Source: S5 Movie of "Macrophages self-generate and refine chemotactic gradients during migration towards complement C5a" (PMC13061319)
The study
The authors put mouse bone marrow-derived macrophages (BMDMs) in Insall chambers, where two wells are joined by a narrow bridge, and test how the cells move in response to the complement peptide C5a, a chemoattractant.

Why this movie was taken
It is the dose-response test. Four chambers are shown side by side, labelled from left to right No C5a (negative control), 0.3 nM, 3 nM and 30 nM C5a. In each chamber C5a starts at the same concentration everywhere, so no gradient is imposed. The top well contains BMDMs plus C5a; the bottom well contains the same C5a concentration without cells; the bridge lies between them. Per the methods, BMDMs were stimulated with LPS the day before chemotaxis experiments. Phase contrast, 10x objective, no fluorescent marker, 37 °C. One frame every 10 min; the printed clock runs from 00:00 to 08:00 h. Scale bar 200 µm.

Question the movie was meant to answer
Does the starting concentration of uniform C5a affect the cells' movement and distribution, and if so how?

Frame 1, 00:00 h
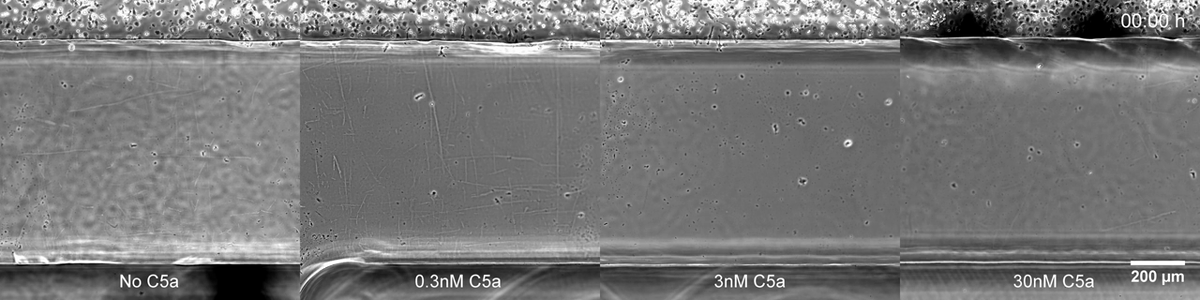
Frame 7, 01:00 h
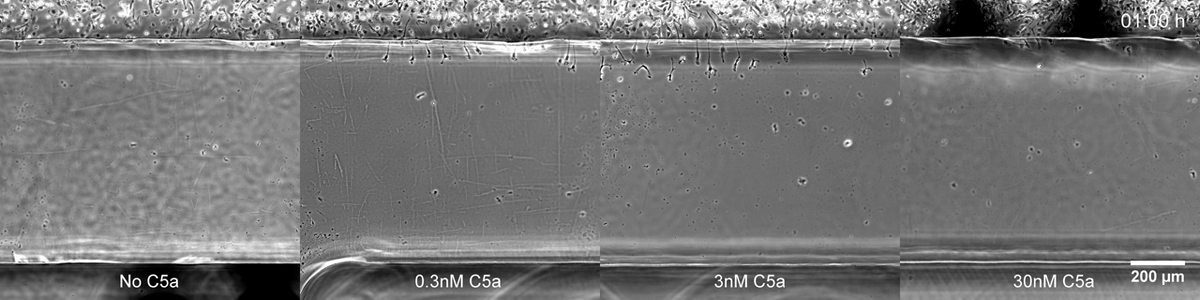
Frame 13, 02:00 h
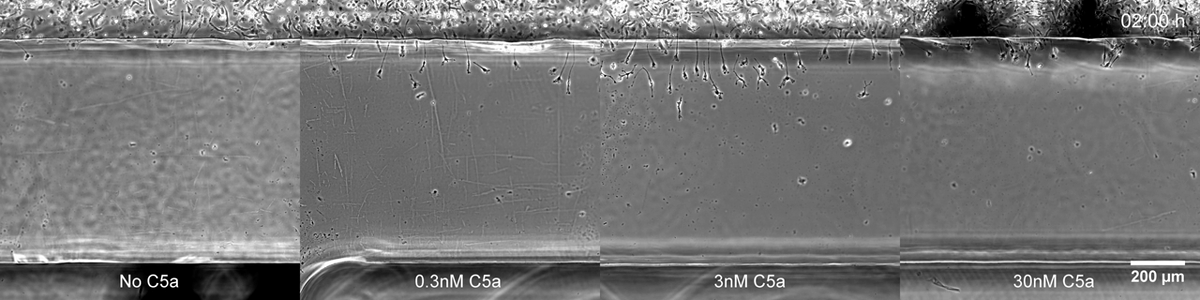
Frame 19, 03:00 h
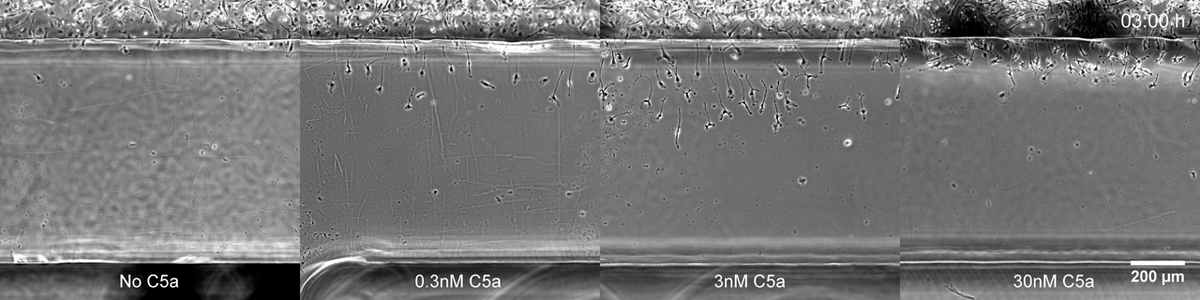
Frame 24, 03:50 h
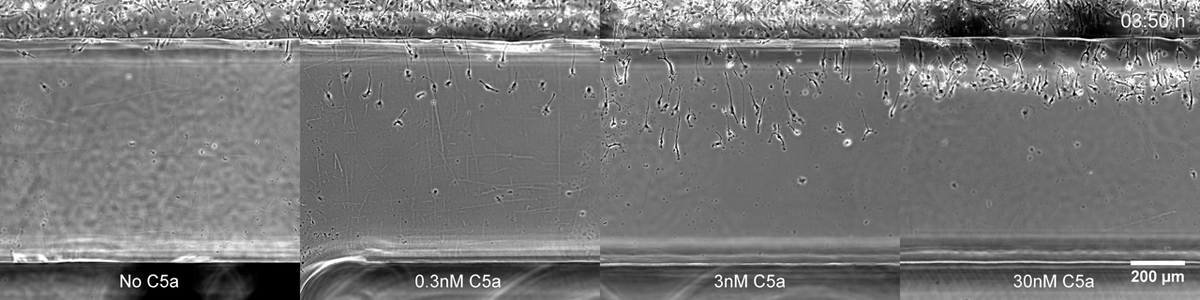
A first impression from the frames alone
First exit at 30 nM is confined to the gap between two dark patches, so the delay may partly reflect local cell supply. Seen: two dark patches cover the well next to the bridge at 30 nM only. In the close-up, the first cells to cross (about 00:10-01:30) come from the better-filled gap between the patches. Cells beside the gap follow from about 01:40-02:00, and the edge fills across its width by about 03:00-03:20. The patches later show more cell texture. Inference: if the patches are cell-poor or blocked, the 30 nM lag is partly a local density or loading effect, not only receptor saturation. If depletion drives exit, denser edge segments should also ignite first, so the same pattern would be a density test inside one chamber. The notes blame saturation and do not mention the patches.

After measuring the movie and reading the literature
Dark patches do not explain the late start
In the one 30 nM chamber filmed, two dark patches that look largely like fading shadows flank the place where most first cells leave, but cells at well-lit parts of the same edge start just as late as cells at the patches, so the patches do not account for the delay.

In uniform C5a, macrophages must first clear attractant from their own well before they can sense a gradient and leave. The first reader worried that at 30 nM the late start partly reflects a poorly filled well, because two dark patches lie on the cell edge and the first cells leave between them. Two limits come first: there is one 30 nM chamber, and the patch cores are clipped to black, so their starting density cannot be counted. My automatic counter failed an empty-field control.

The patches are real and most early cells sit in the gap. But exit is not confined there: another cell leaves right of the second patch at 40 min, and the object seen at 00:10 was already on the bridge. I timed arrival below the edge in 15 segments. Six shadowed segments had a median of 140 min, six lit flanks 145 min (p 0.70), and the gap 100-130 min. All 15 were later than the medians at 3 nM (50) and 0.3 nM (70). The gap does lead the flanks by 35 min (nominal p 0.036), but its lead is not exceptional among 13 neighbouring windows (p 0.15), and it rests on about six cells.

Shading is the better reading of the patches. In both, black spreads within 20 min over places where cells were visible at frame 1, and the darkness almost vanishes over 6-8 h. A similar shadow in the 10 nM chamber of S3 Movie hides a clump of cells and then reveals it. Against this, the strip beside the S3 edge looks sparse after clearing, and five of six shadowed segments at 30 nM admit their first cell late. A partial local shortage is not excluded, nor is a bubble; the cause of the shadow is untested.

The delay also occurs without patches: at 100 nM a lit, populated well has few cells on the bridge at 3-6 h. That depletion causes the delay is inferred here. At the model's diffusion rate, C5a should even out across a patch in minutes, which argues against local ignition by density.

The paper reports the 30 nM delay and that starting density changes when the wave begins, with three densities in S2 Fig. Earlier work describes the high-attractant delay and density-dependent outward migration. Figs 1-3 show no comment on the patches. What remains is technical: this example chamber has a shading defect, which is not evidence against the depletion or saturation account.

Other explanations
A. Cores partly cell-poor near the edge, so fewer scouts there (about 20%). For: 5 of 6 shadowed bins enter late; sparse strip in S3. Against: lit flanks equally late; cells seen in the margins and in areas later blacked out. Untested in the core. It would shift some segments, not all 15 bins.
B. Bubble, meniscus or sealant alters access or medium volume (about 10%, may coexist). For: dome shapes on the edge that change over hours. Against: no interface is resolved. Untested.
C. Denser segments deplete C5a first and ignite first (about 3%). Against: fast lateral diffusion (inference). Density itself could not be measured, so the brightness test is only a proxy.
D. Chance clustering of about 6 early gap cells. The gap lead is not exceptional among 13 windows (p 0.15 and 0.23), and 3 nM bins range 10-130 min along a lit edge; but gap v flank reach has p 0.036. Cannot be settled with one chamber.

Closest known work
Nearest: PMC13061319 (source; passages, Figs 1-3, S1 and S2 Figs opened): density sets onset time and high C5a delays it, compared between chambers. Left as new: only segment-by-segment timing within one chamber, which showed no shadowed-v-lit-flank difference.
PMC4794234 (passages opened): saturation delays the wave in model and live cells.
PMC5665449 (passages opened): more LPA delays melanoma migration until broken down.
PMC4196730 (passages opened): outward migration from an Insall well depends on density, between chambers.
PMC3001854 (passages opened): protocol says to keep the chamber bubble free; makes a bubble plausible, shows no such shadow.

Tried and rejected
Automatic cell counts looked similar under and beside the patches but are discarded: the detector gave 59, 2, 17 and 34 hits on bridge regions, and a synthetic shadow cut its core counts from 18 to 7 and 12 to 8. First band-activity onset was spoiled by drift at the optical edge in the other chambers and replaced. S3 reach timing under the shadow (frames 9 and 10, against 5-15 elsewhere) is neither early nor late; cells already on that bridge weaken it.

